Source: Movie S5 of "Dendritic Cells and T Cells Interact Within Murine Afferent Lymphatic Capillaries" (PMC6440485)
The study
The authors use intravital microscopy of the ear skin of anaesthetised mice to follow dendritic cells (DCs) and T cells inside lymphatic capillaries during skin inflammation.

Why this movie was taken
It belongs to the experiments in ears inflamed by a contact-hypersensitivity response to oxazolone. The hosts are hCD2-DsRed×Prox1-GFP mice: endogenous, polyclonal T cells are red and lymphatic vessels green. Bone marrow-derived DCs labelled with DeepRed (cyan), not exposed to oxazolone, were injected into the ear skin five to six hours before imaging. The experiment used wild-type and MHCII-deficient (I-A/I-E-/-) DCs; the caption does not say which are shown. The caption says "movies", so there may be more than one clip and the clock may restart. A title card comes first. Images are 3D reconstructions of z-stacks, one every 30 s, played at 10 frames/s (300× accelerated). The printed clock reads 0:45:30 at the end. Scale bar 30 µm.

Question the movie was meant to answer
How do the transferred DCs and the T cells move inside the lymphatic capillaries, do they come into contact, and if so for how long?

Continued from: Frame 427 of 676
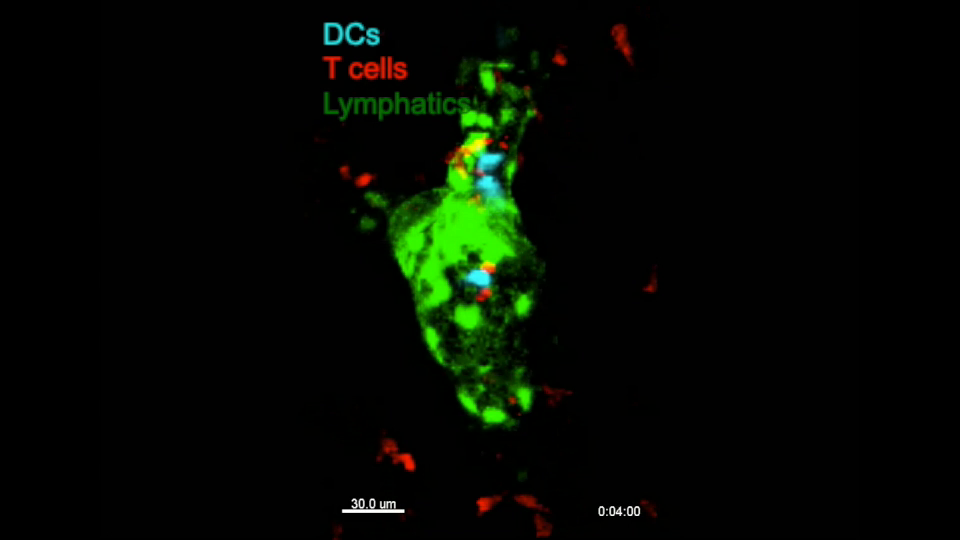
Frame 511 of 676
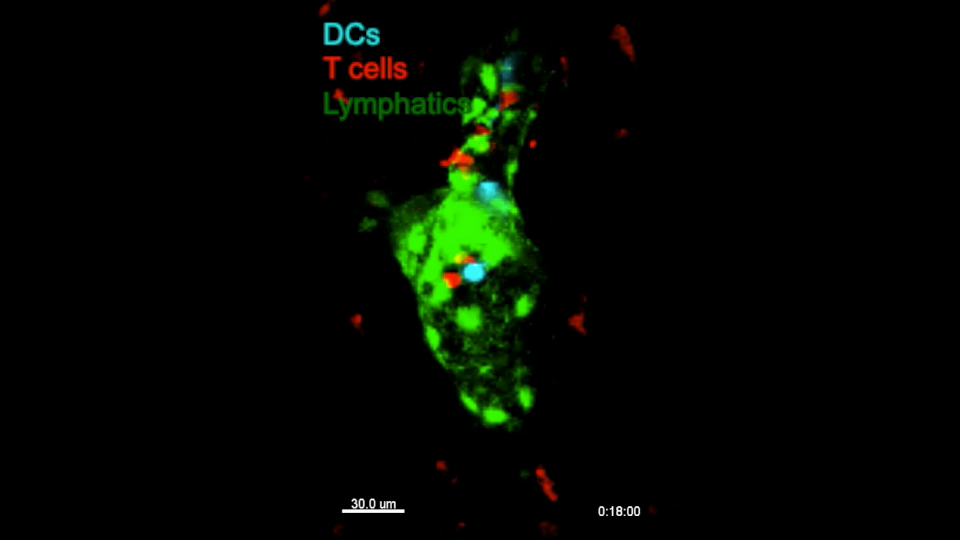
The annotated DC keeps one T cell close while a second comes and goes. The two are now clearly separate cells: at 8 min 30 s the larger, brighter one lies against the DC and the smaller, dimmer one stands about 3 µm from its edge. From 13 min the brighter cell withdraws over an endothelial patch, touches the DC again at 15 min, and is about 26 µm from its centre at 16 min 30 s. It returns by 18 min, when both T cells lie beside the DC.

The dimmer T cell, if tracked correctly, never leaves by more than about 3 µm. It changes sides repeatedly and follows while the DC wanders, including a move of about 15 µm toward the neck between 16 min 30 s and 18 min. That joint movement fits mobile but persistent adhesion, whereas the brighter cell makes repeated brief contacts. Differences in integrin activity, T-cell subset or antigen specificity could each explain this, and none is reported here.

The neck DCs were indeed two cells: one travels about 45 µm along the neck within 7 min, away from the presumed blind tip, then slows, while the other stays at the neck entrance. Their different behaviour argues against bulk flow and suggests that active crawling or adhesion sets each DC's progress.

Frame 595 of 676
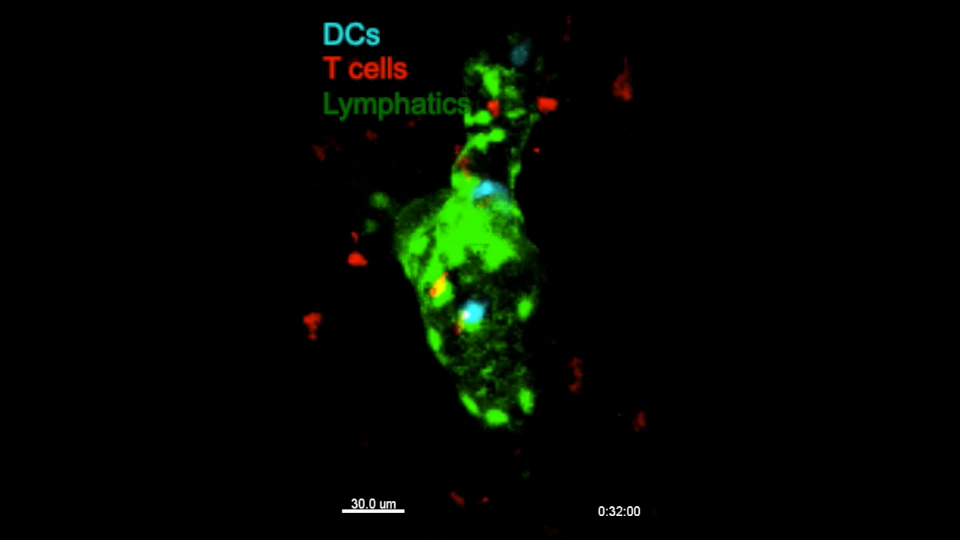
The annotated DC continues one persistent association while the other T cell makes short visits. The smaller, dimmer T cell stays within about 1.5 µm of the DC's edge from 18 to 32 min, if its size and brightness identify it correctly. It slides from the neck side to the tip side and follows as the DC wanders, so its association, already present at the start, now exceeds 30 min with only small gaps.

The brighter T cell leaves after 18 min, crawling toward the tapered end at about 20 µm/min between 19 min and 20 min 30 s, and is about 41 µm away at 21 min. It turns back, reaches the DC by 23 min 30 s, and mostly stays close until 28 min, meeting the other T cell as well. After another touch around 29 min it leaves by 30 min and is about 21 µm away, over an endothelial patch, at 32 min. These visits last minutes, and re-encounter in a confined, poorly flushed lumen could explain them without antigen recognition.

The DC finally crawls about 13 µm toward the presumed blind tip in 2 min 30 s, so flow toward the neck cannot dominate its movement. Meanwhile the DC at the neck entrance barely shifts, suggesting local adhesion, perhaps through integrins.

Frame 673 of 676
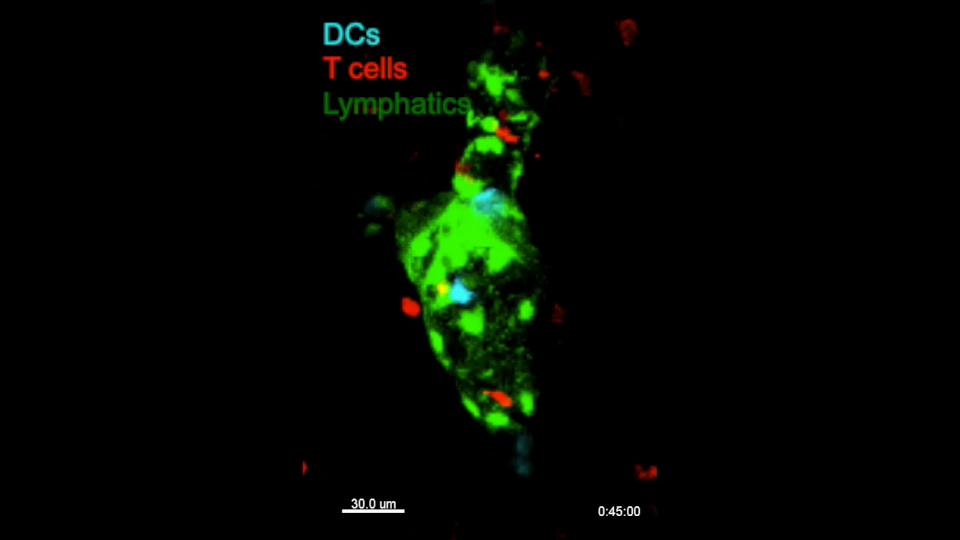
The annotated DC's long association with the dimmer T cell now ends. The DC reverses about 12 µm away from the presumed blind tip by 34 min 30 s, and the brighter T cell rejoins it from 33 min 30 s to 34 min 30 s, then crawls off toward the tip and fades, probably moving in depth. The dimmer cell stays attached, stretches thin at 35 min 30 s and is about 8 µm from the DC's edge at 36 min. It had been beside the DC since the start, so this association lasted at least about 35 min, if identities hold.

The released T cell settles over one endothelial patch from 36 min 30 s. The DC then crawls about 18 µm toward it by 38 min 30 s and pauses. They lie near each other to the end, mostly separated by 2–4 µm, so contact is unproven; the wall may be holding the T cell, and nearness need not mean recognition.

At the tip, a T cell appears inside the outline at 39 min and wanders there. It may be the brighter cell resurfacing, as it had headed that way, or a new arrival from another depth. Another T cell overlaps the vessel edge from about 41 min 30 s and is outside again by 44 min, so overlap alone does not show entry. Dim DCs outside approach the tip at roughly 6–7 µm/min, compatible with CCL21 guidance.

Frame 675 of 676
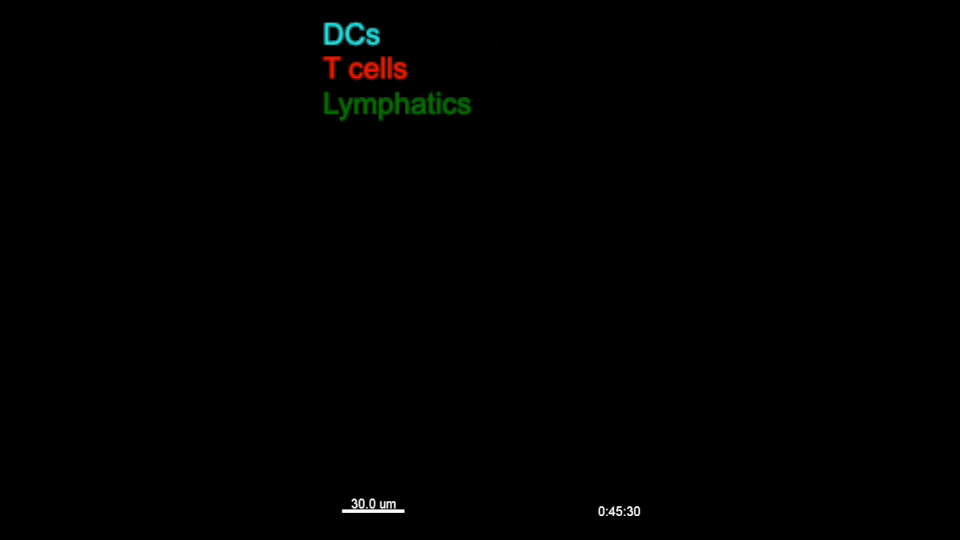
The DCs, T cells and endothelium have not visibly done anything new: all three labels vanish together at 45 min 30 s, including Prox1-GFP in a fixed vessel wall, so the recording has simply run out. The first clip ended the same way, which makes an empty closing time point the best reading there too.

The last approach is therefore cut off. At 45 min the DC and T cell had closed to about 9 µm between centres, with their edges nearly touching. They had been neighbours since about 38 min 30 s but mostly with a small gap, so no contact time can be given, and the endothelium may have held the T cell as much as the DC did.

Across both clips, DCs and T cells crawled actively. Each annotated DC kept one mobile T cell close for about 25 min or at least 35 min, while another made briefer or incompletely seen contacts. That fits scanning through adhesion of varying strength. In lymph nodes, one study found polyclonal CD4 T cells touching DCs for under 5 min (PMC6682365), so the two long associations need explaining. With neither genotype nor antigen specificity identified, these pairs cannot show whether MHCII affects contact duration.

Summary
In inflamed ear skin, transferred DCs and endogenous T cells share lymphatic capillaries, where they crawl and meet. The movie has two clips. In the first, an annotated DC leaves a cluster while a T cell crawls towards it. They touch by 7 min; the T cell crosses the DC's face and then stays beside it as it travels. A second T cell first touches at 26 min and keeps close to the DC from 29 min 30 s. The first seems to let go at about 32 min 30 s; the clip ends with the second still attached.

In the second clip, a DC is already accompanied by probably two T cells at 0 min. The larger, brighter one leaves and returns several times. The smaller, dimmer one moves around the DC and follows it until about 35 min 30 s, then detaches and settles over an endothelial patch. The DC later pauses near it, mostly without proven contact. LFA-1 and ICAM-1 adhesion, known to support T-cell crawling in inflamed capillaries (PMC10452152), could explain such mobile contacts, though neither was imaged here.

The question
The movie answers partly. Both cell types crawl, change speed and direction, and touch. In the first clip (frames 77–337), one association lasted about 25 min, with gaps of up to about 3 µm; another lasted at least 7 min, its end unseen. In the second (frames 341–673), one T cell made visits lasting minutes, while the other stayed within about 3 µm of the DC for at least 35 min, if identities hold. So contacts were not uniformly short-lived. In lymph nodes, one study found polyclonal CD4 contacts with DCs under 5 min and defined stable conjugates as 20 min or more (PMC6682365); the two long associations here last that long, but the partners keep sliding and small gaps open. Depth overlap, 30 s sampling, uncertain identities and few, selected pairs limit this. DC genotype and T-cell specificity are unknown, so MHCII dependence is not answered.

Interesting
DCs reverse within the lumen: in the second clip the annotated DC crawls about 13 µm towards the presumed blind tip, then about 12 µm back. Bulk flow probably does not control its direction; confidence is fairly high for movement, lower for cause. Tracking it alongside injected tracer would test this.

Two T cells on the same DC behave differently: one follows it for at least 35 min, the other comes and goes, reaching about 20 µm/min when away. The persistent one may have higher integrin activity or recognise something on the DC. Confidence is moderate for the behaviour and low for the cause. Labelling CD4 and CD8 cells, imaging calcium, and comparing MHCII-deficient DCs or LFA-1 blockade would test it.

The endothelium may also hold T cells independently of DCs: the released T cell stays over one Prox1-GFP patch from 36 min 30 s to 45 min, including while the DC is away. Confidence is moderate, because depth is unclear. Blocking ICAM-1 and comparing dwell times with and without a DC nearby would test this.

In the first clip, the second T cell accelerates from net progress of about 3 to about 13 µm/min before reaching the DC, which does not advance towards it; in the first encounter both cells converge. Short-range attraction is possible, but chance is equally plausible with two encounters; confidence is low. Many approach tracks compared with randomised tracks, then chemokine-receptor blockade, would test it.

